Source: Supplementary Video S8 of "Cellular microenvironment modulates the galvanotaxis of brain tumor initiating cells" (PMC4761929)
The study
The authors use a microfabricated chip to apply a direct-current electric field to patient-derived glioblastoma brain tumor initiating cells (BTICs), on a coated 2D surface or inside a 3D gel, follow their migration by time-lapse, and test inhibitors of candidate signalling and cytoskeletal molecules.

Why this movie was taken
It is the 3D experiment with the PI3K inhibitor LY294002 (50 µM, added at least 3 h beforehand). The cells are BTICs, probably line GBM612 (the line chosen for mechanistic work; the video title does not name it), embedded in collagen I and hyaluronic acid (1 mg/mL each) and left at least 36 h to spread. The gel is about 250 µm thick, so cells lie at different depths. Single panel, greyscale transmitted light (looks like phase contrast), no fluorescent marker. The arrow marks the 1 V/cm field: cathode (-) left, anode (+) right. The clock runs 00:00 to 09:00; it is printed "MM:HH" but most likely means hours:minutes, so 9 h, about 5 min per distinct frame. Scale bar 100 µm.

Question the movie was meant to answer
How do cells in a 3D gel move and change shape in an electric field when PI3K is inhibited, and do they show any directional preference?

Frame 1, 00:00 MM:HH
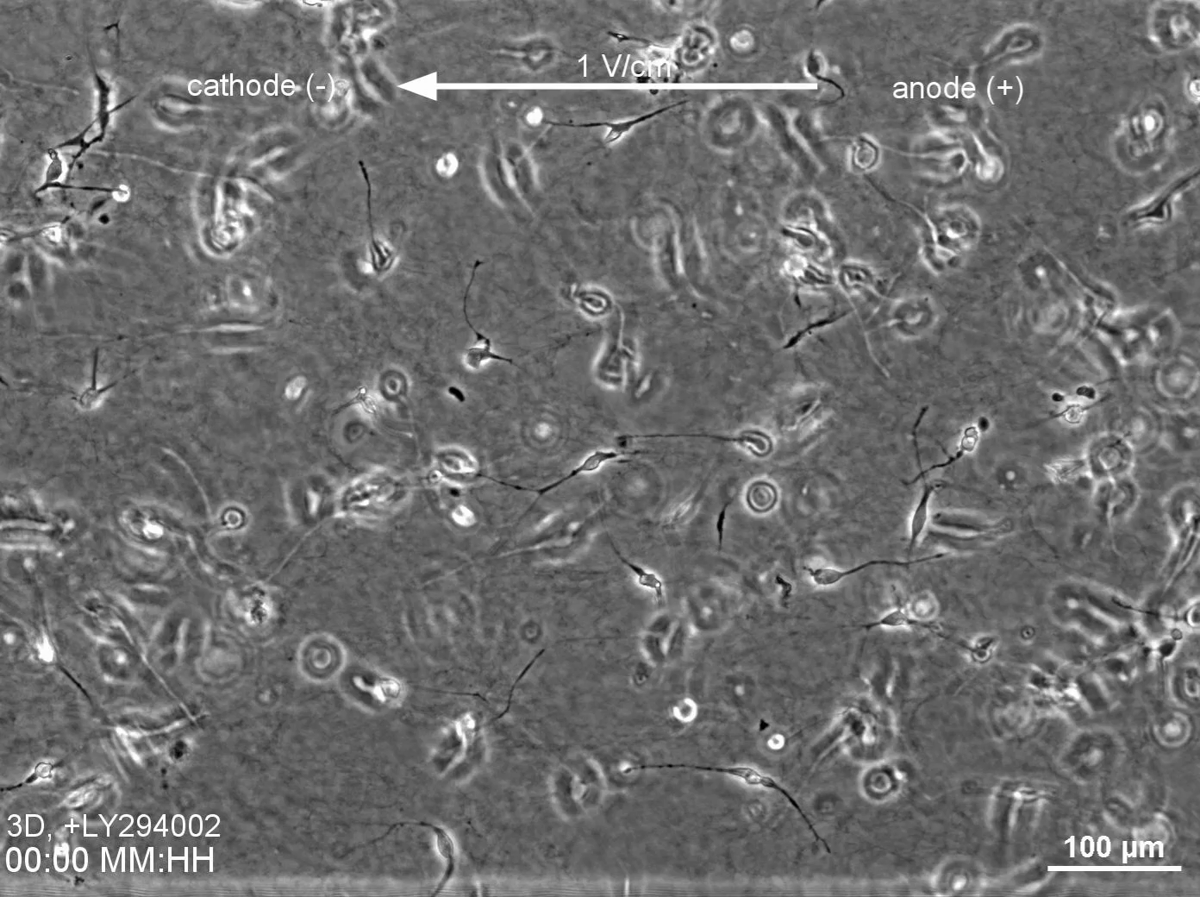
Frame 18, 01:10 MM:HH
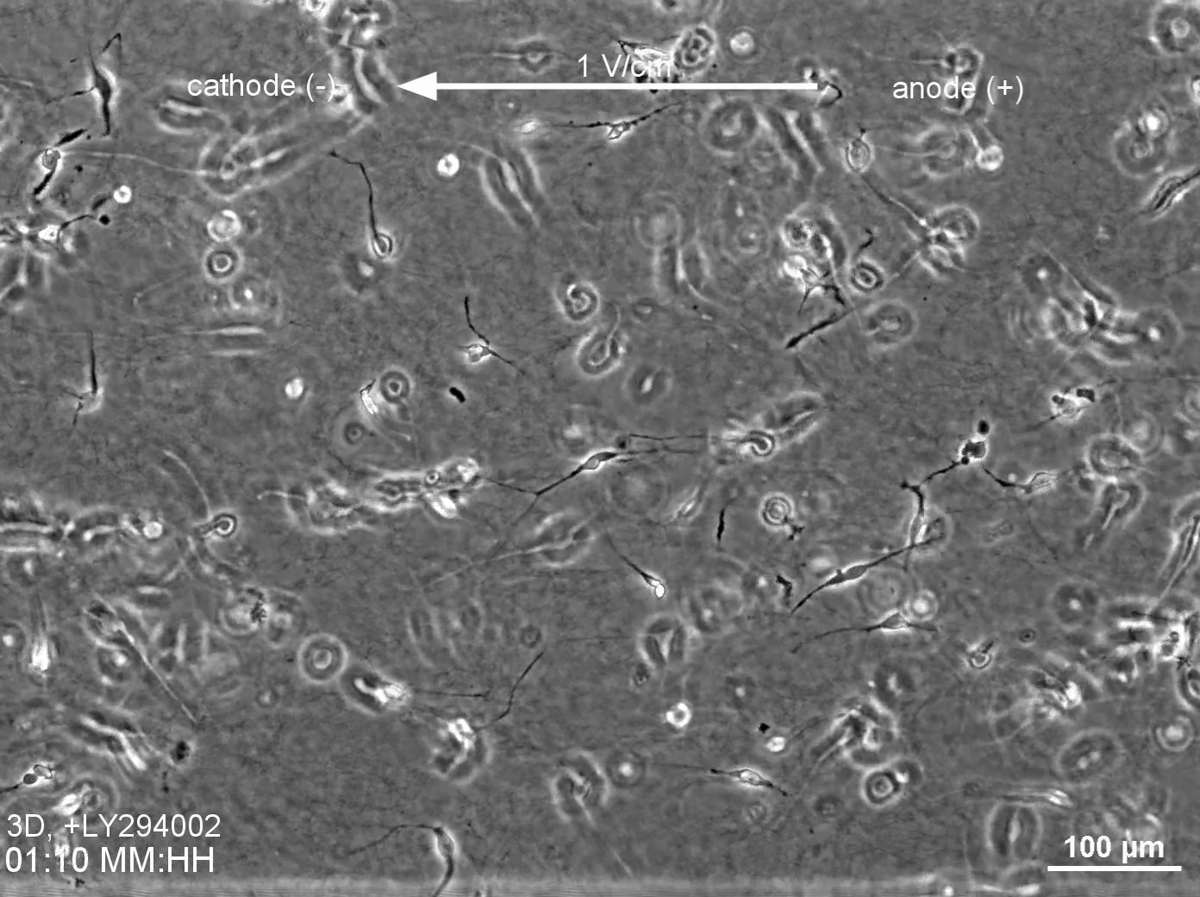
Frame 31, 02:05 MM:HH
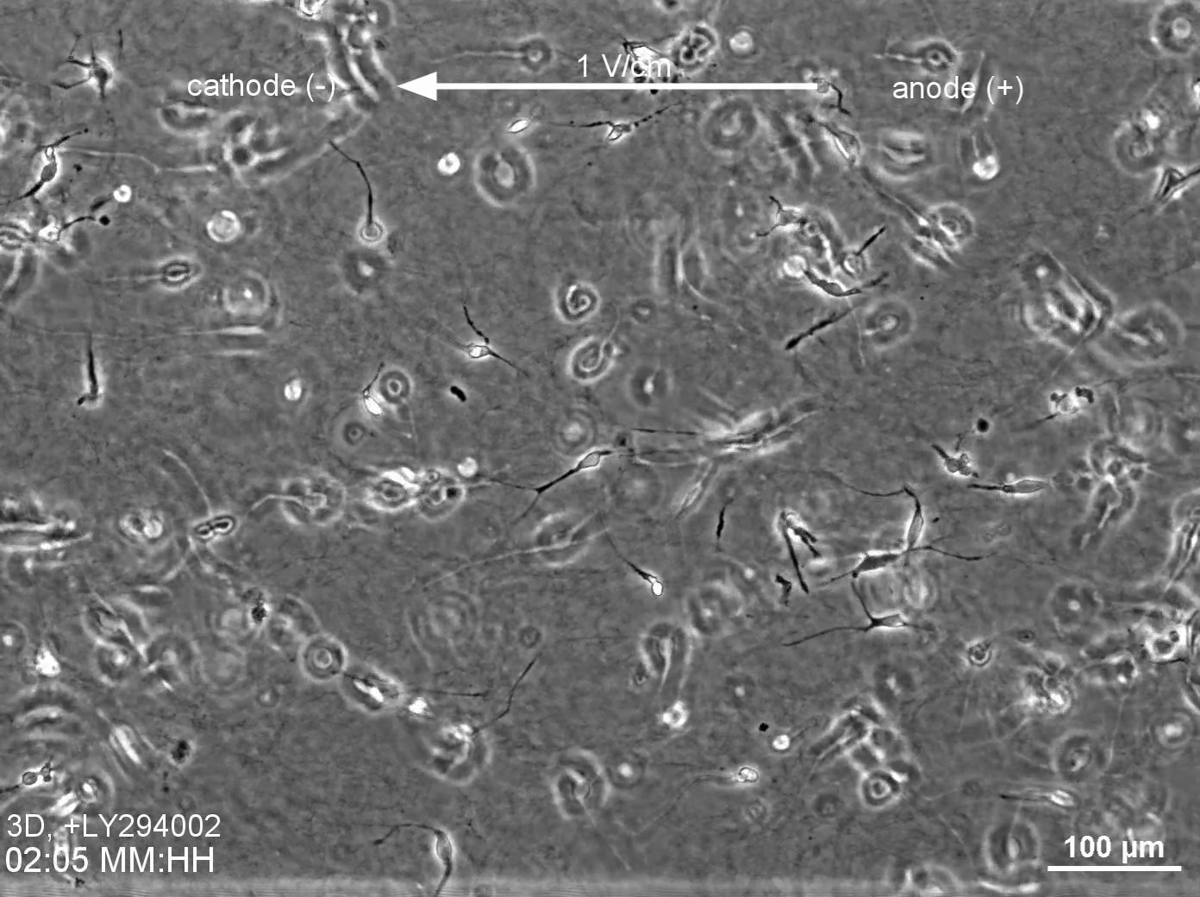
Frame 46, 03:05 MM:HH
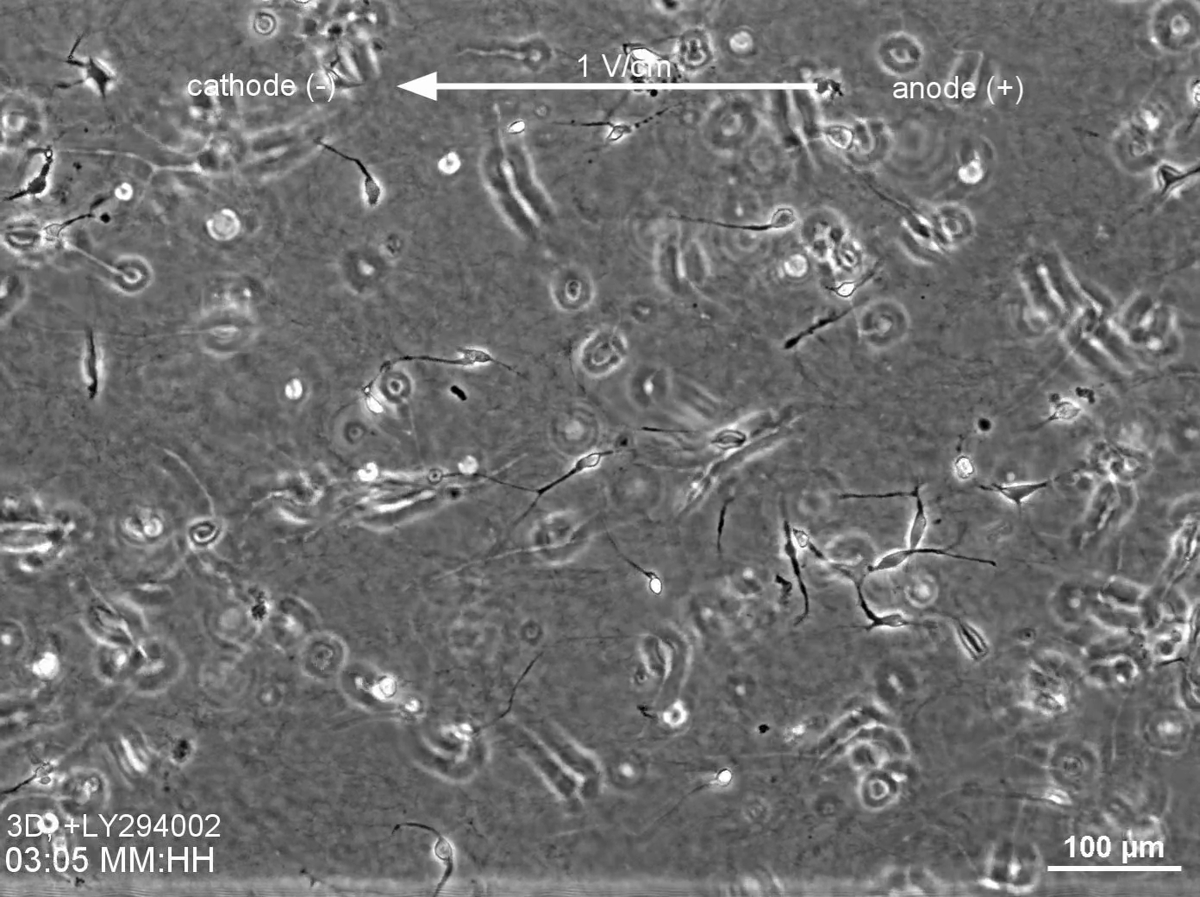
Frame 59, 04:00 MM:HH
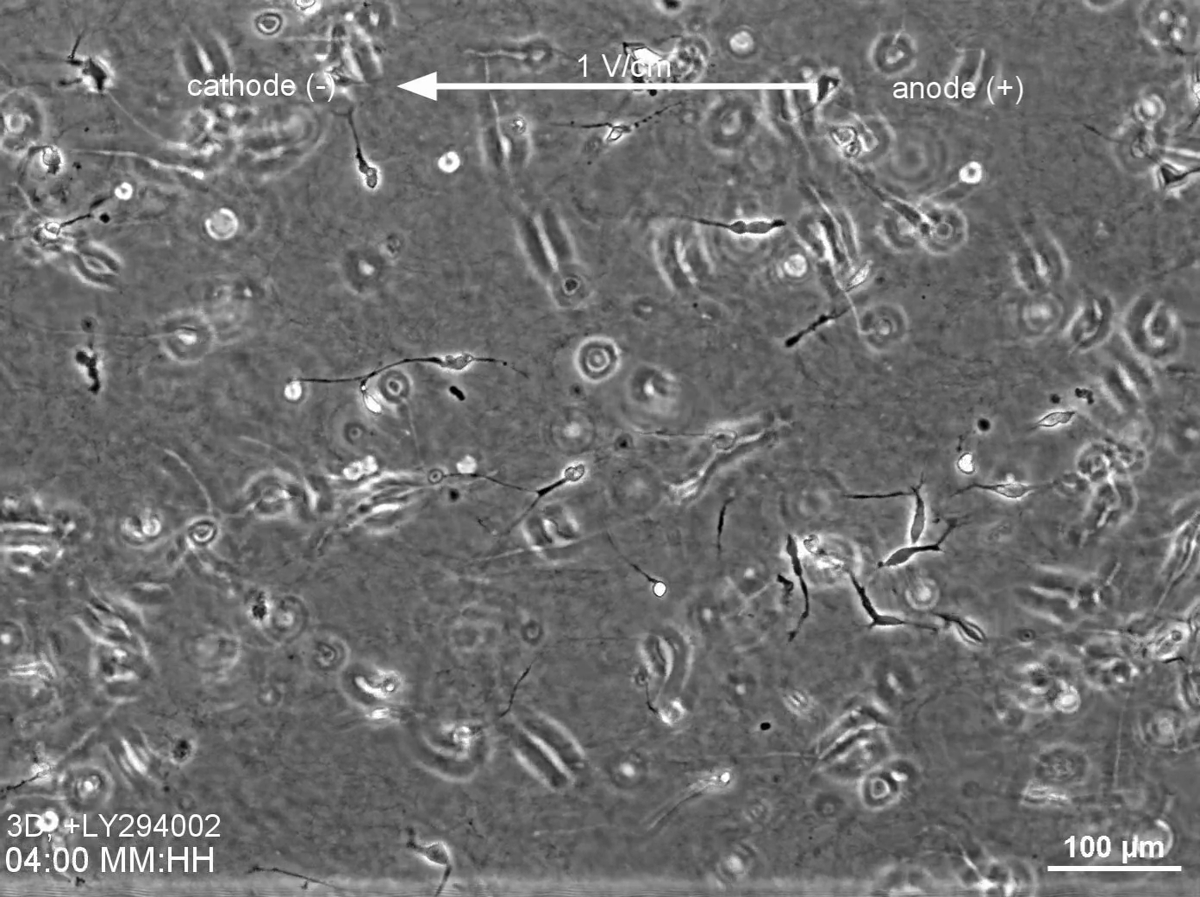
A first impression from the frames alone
Cathodal bias persists in LY294002 but looks diluted, with step size unchanged. Seen: of 21 conspicuous cells followed, 15 ended more than 10 µm cathodally, 3 anodally and 3 near their start. Feature steps were 169 cathodal against 103 anodal, versus 217 against 65 in the companion movie, with similar step length. The dark ball in the anodal cluster stays within about 1-2 µm in the contact sheets while cells pass it, so bulk gel drift does not easily explain the bias. Inference: PI3K, or another LY294002 target such as mTOR or CK2, may sharpen direction more than it powers movement in the gel, leaving a partly PI3K-independent cathodal signal. One movie per condition and no zero-field control make this provisional.

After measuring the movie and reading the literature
Drug slows cells; no clear loss of direction
In one movie of glioblastoma cells in a 3D gel with a PI3K-blocking drug, 20 of 28 followed cells ended nearer the negative electrode and 3 nearer the positive one; compared with one untreated movie there was no measurable loss of direction, though a small loss cannot be excluded, and movement was slower, so the proposed 'direction blurred, movement intact' is not borne out.

Glioblastoma initiating cells in this collagen/hyaluronan gel crawl to the cathode, opposite to their behaviour on laminin. The first reader saw the bias survive LY294002 but thought it diluted, with normal step size, and inferred that PI3K sharpens direction more than it powers movement. The tests that would settle this, replicate gels, a zero-field movie and pAkt in the gel, are not available here.

The bias is real. Of 28 cells followed by hand, 20 ended more than 10 µm toward the cathode, 3 toward the anode and 5 near their start. The gel did not drift, and the same tracker reports anodal movement in both 2D movies.

The dilution is not established. In the untreated 3D movie 16 of 21 cells went cathodally; mean cosines were 0.65 with drug and 0.48 without (p = 0.30). Automated ten-minute steps were 72% cathodal with drug and 75% without, a difference of 3 points (interval -13 to +7); the reader's gap was 15 points. Against my reading, all six automated point estimates lean slightly the reader's way. A small dilution therefore stays possible.

The unchanged step fails. Ten-minute steps averaged 4.9 µm against 6.3 µm, with an interval clear of zero, and in-focus cells in equal three-hour windows moved at 11 against 23 µm per hour. This is one gel against one, and the drug gel is denser and more out of focus, so the cause of the slowing is untested.

The paper already answers the question. Citing this movie, it reports motility down to 0.43 µm/min and directedness up to 0.86 under LY294002 in 3D (Fig. 5E), with zero-field directedness near zero. Weaker direction with intact motility is what it reports in 2D (Fig. 4C). The persistent cathodal signal is thus published, and the proposed role for PI3K runs against the published 3D replicates.

A loose end: this movie does not reproduce 0.86. Keeping only in-focus cells lowered my value to 0.53 (interval 0.18-0.82), so deep cells do not explain the gap. My control is also below its published value, and single-movie counts fail elsewhere: in 2D they do not show the paper's attenuation. This is a reason to ask for the tracks, not a finding.

The nearest other paper I opened found LY294002 decreasing cathodal electrotaxis of U87 and U251. I found no second 3D test of PI3K in glioma galvanotaxis. Interest is low.

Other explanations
1) First reader's reading (PI3K sharpens direction more than it powers motion in the gel): needs lower directedness and equal steps. For: all six automated point estimates are slightly lower with LY. Against: intervals include zero, hand tracks go the other way, steps are shorter, and the paper's replicates show the opposite. About 10%.
2) Counting artefact: pooled, correlated features (soma, process, out-of-focus rings) in a crowded gel, with slower motion giving jitter more weight. Plausible source of 169:103 vs 217:65, since the same comparison here gives a gap of 3 points rather than 15. About 70%; inference, the reader's own counts could not be re-run.
3) Gel drift: excluded in S8 (0.0 px in x); S6 drifts 5.5 px (4 um) leftward in 12 h, small beside cell displacements.
4) Field-independent bias: untestable in the movies; paper's zero-field value near 0 argues against. About 5%.
5) Slowing due to gel density, batch or focal depth rather than drug: S8 is denser and more out of focus, though slowing persists in in-focus cells. About 35%. Off-target action is also possible: KCa3.1 current in glioblastoma cells is LY294002-sensitive (PMC8782274, abstract in a check only).

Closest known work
Nearest, opened: PMC4761929 (source): same movie and experiment; cathodal bias kept under LY, directedness up, motility down. Left as new: nothing established; only the unreplicated mismatch in size between this movie and the published means. PMC3629049 (passages read): 20 uM LY294002 lowers pAkt and significantly decreases field-directed, cathodal migration of U87, also reduced in U251; same drug, established lines, opposite drug effect on direction. PMC9027426 (passages read): patient-derived glioblastoma, mostly anodal; the AKT inhibitor capivasertib abolished migration except in PTEN-mutant cells; different drug, no 3D PI3K test in the passages read. PMC9498326 (passages read): glioma in 3D collagen goes to the anode; no PI3K passage returned. PMC6441013 and PMC8782274: search abstracts only.

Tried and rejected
Drift by global registration: none in S8. A parallel tracking job returned nothing and was rerun serially. Chain tracks break on fast or shape-changing cells and favour slow features (median net speed 5.3 vs 12.7 um/h for net >15 um); used as support only. Vertical bias: up and down steps in S8 about equal (131:125). Restricting to in-focus cells to test whether deep cells explain the shortfall from 0.86: the cosine went down to 0.53, not up, so that explanation failed (subset chosen by eye after tracking). The automated 2D comparison contradicts the paper's 2D attenuation (S4 with LY looks more anodal than S1), so single-movie feature counts, including mine, are poor at modest directedness changes. Searches found no second report of PI3K inhibition in 3D glioma galvanotaxis.

